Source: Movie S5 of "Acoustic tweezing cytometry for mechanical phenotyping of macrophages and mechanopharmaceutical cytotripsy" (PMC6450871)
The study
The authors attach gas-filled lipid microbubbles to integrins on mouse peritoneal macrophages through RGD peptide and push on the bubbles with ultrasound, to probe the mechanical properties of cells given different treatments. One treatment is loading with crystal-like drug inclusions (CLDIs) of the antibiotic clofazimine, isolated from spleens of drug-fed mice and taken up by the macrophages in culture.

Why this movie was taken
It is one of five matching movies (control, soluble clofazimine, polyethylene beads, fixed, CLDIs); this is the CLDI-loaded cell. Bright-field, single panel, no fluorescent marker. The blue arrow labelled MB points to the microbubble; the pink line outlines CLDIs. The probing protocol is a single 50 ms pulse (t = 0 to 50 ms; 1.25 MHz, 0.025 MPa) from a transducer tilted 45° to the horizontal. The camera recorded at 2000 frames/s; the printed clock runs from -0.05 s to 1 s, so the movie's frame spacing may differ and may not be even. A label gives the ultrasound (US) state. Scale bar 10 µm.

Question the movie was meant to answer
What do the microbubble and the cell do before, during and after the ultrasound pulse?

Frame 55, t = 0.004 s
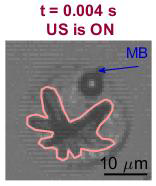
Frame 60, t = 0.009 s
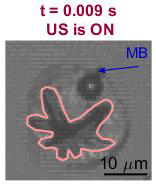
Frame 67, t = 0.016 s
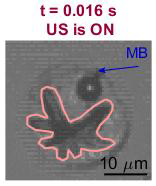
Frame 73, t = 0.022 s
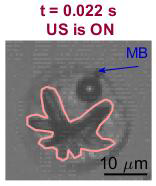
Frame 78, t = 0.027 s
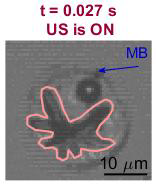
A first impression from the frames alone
The crystal fork opens and closes reversibly around the advancing bubble, without visible contact. Frames: the dark crystal arms shift against the static outline, and a lighter strip opens inside the outline along the fork side of the near arm during the push. The arms move in opposite directions by up to about 0.5 µm (notes), while the fork base moves about 0.1 µm and the bubble rim stays about 1 µm away in projection. They close again after the sound stops. Opposite motion cannot be stage shift or a uniform acoustic push on the crystals. Inference: cytoplasm displaced by the bubble wedges the fork apart, so the branched inclusion flexes or pivots like a spring. It could contribute both to the faster-than-power-law slowing late in the pulse and to the recoil. Crystals described as elastic elsewhere (PMC5811454) make this plausible. If so, CLDIs may act as internal elastic elements in the cell's mechanics and not only as filler.

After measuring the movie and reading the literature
Pushed bubble reversibly shifts drug crystals inside cell
In the one cell filmed, an ultrasound-pushed bubble shoved the two nearest drug crystals aside by about 0.4 to 0.7 micrometres and they mostly returned, most simply because the deforming cell carried them; nothing shows that they act as a spring.

This rests on one cell and one pulse, and the tests that would show cause (depth imaging, off-axis bubbles, more cells) cannot be run here.

The two crystal arms facing the bubble do move during the pulse. Bands appear along both arms, fade after the sound stops and are absent before it starts. Measured across each arm, the base-side half moves outward by 1.6 pixels (0.38 µm) on the left and 3.0 pixels (0.69 µm) on the right, against frame noise of 0.08 pixel; planted shifts are recovered to 0.1 pixel. Other estimates for the right arm run from 2.4 to 3.8 pixels. The base and lower crystals move much less, which excludes stage shift. By one second 81-88% of the shift has gone.

The geometry is less secure. A straight rod shows motion across itself well and along itself badly. One fit gives both arms the same vector, parallel to the bubble's path; a wider search moves the lower left arm sideways but constrains the other patches poorly. Widening is likely, but opposite vectors are not established. Nor is it a hinge: the left arm shifts fairly evenly and the right arm shifts more in its lower half than near its tip.

The best explanation is passive carrying. The bubble travels 3.2 µm; when it is halfway the arms have made only 8-16% of their shift, and the rest comes as it draws near. The right arm retraces this curve on return; the left lags at low displacement, which counts against a purely passive, position-set response. Crystals without a bubble stay still under stronger pulses (S11, one cell), and beads near a bubble move slightly while far beads do not (S3). In S6 a bubble moves a rod. That cytoplasm transmits the push is inferred.

The spring idea is not supported. Fig 2A draws what appears to be this cell with separate crossing rods; compliance does not vary with crystal area (Fig S1); and CLDI cells are softer. Still, steep late engagement is also what a spring would give, tilt is unresolved, and bowing of the right rod is not excluded.

The source paper reports bubble-driven crystal displacement and rotation at higher power and explains it as force transmission. Crystal bending is stated in PMC5811454. What is left is a gentle-pulse, largely reversible case of a known effect: probing pulses also strain the inclusions, which could serve as internal strain markers.

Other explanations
1. A branched inclusion flexes or pivots as a spring (first reader): about 10%. For: mostly reversible; CLDI material said to bend and relax (PMC5811454); arm engagement is steep late in the push, when the bubble slows, as a spring would also give. Against: drawn as crossing rods; no base-hinged profile; CLDI area does not correlate with compliance (Fig S1A, R² 0.0023); CLDI cells are softer, not stiffer. No force on the crystals is measured.
2. Mostly common translation that mimics opening because the edge normals oppose (aperture effect): about 35% that it contributes. For: shared vectors, a check. Against: lower left arm's sideways vector, a check, though that patch includes nearly static neighbours.
3. Out-of-plane tilt or refocus of rigid rods: about 40% that it contributes. For: downward 45° force; mean arm grey level up 1.5-3; odd axial retraction of the upper left patch. Not separable in one plane.
4. Bubble refraction, compression or overlay artefact alone: about 5%. Against: left arm far from the bubble; small base shift in the same frames; planted shifts recovered with the static overlay kept. Refraction was not modelled.
5. Direct acoustic push on crystals: under 3% (S11).
Rivals 2 and 3 may act together with the best explanation, so these figures do not sum to 100%.

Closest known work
Nearest: PMC6450871 (source, opened). Same bubble-to-crystal transmission, with displacement and rotation of individual rods; uses stronger, destructive pulses. What is left as new: in 1 cell, the gentle pulse also moves crystals, mostly reversibly and supralinearly with bubble position.
PMC5811454 (opened at passages): says, citing Horstman 2017, that the crystals are elastic, bend and relax under force, and could influence cell mechanics; no such measurement in the passages read. Horstman 2017 was not found or read.
PMC7605868 (opened at passages): one bubble indents and releases a gel by micrometres; no cells or inclusions.
PMC10590420 (opened at passages): bubble displacement on stem cells; no intracellular particle tracking in the passages read.
PMC3469554, PMC6321048: search hits only, not opened.

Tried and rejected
First pixel mask was empty; its region values discarded. Tile flow was too aperture-limited and bubble-contaminated. A check ended with an error after the usable left-arm bins; upper right-arm bins there disagreed (-1.25, 0.75, 0.25 px) and the near-tip bins were unreliable (one left bin had a 2.8 px null). S6 ellipse angles mix bubble and rod. A hinge term did not improve the left arm and gave the right arm a slope of the wrong sign for a base hinge; the affine gain on the right shows uneven motion, not its cause. I first read the opposition as wholly an aperture effect; a check weakened that. My first statement that both arms follow bubble position without hysteresis came from small-shift tracking; a check upholds it for the right arm only.

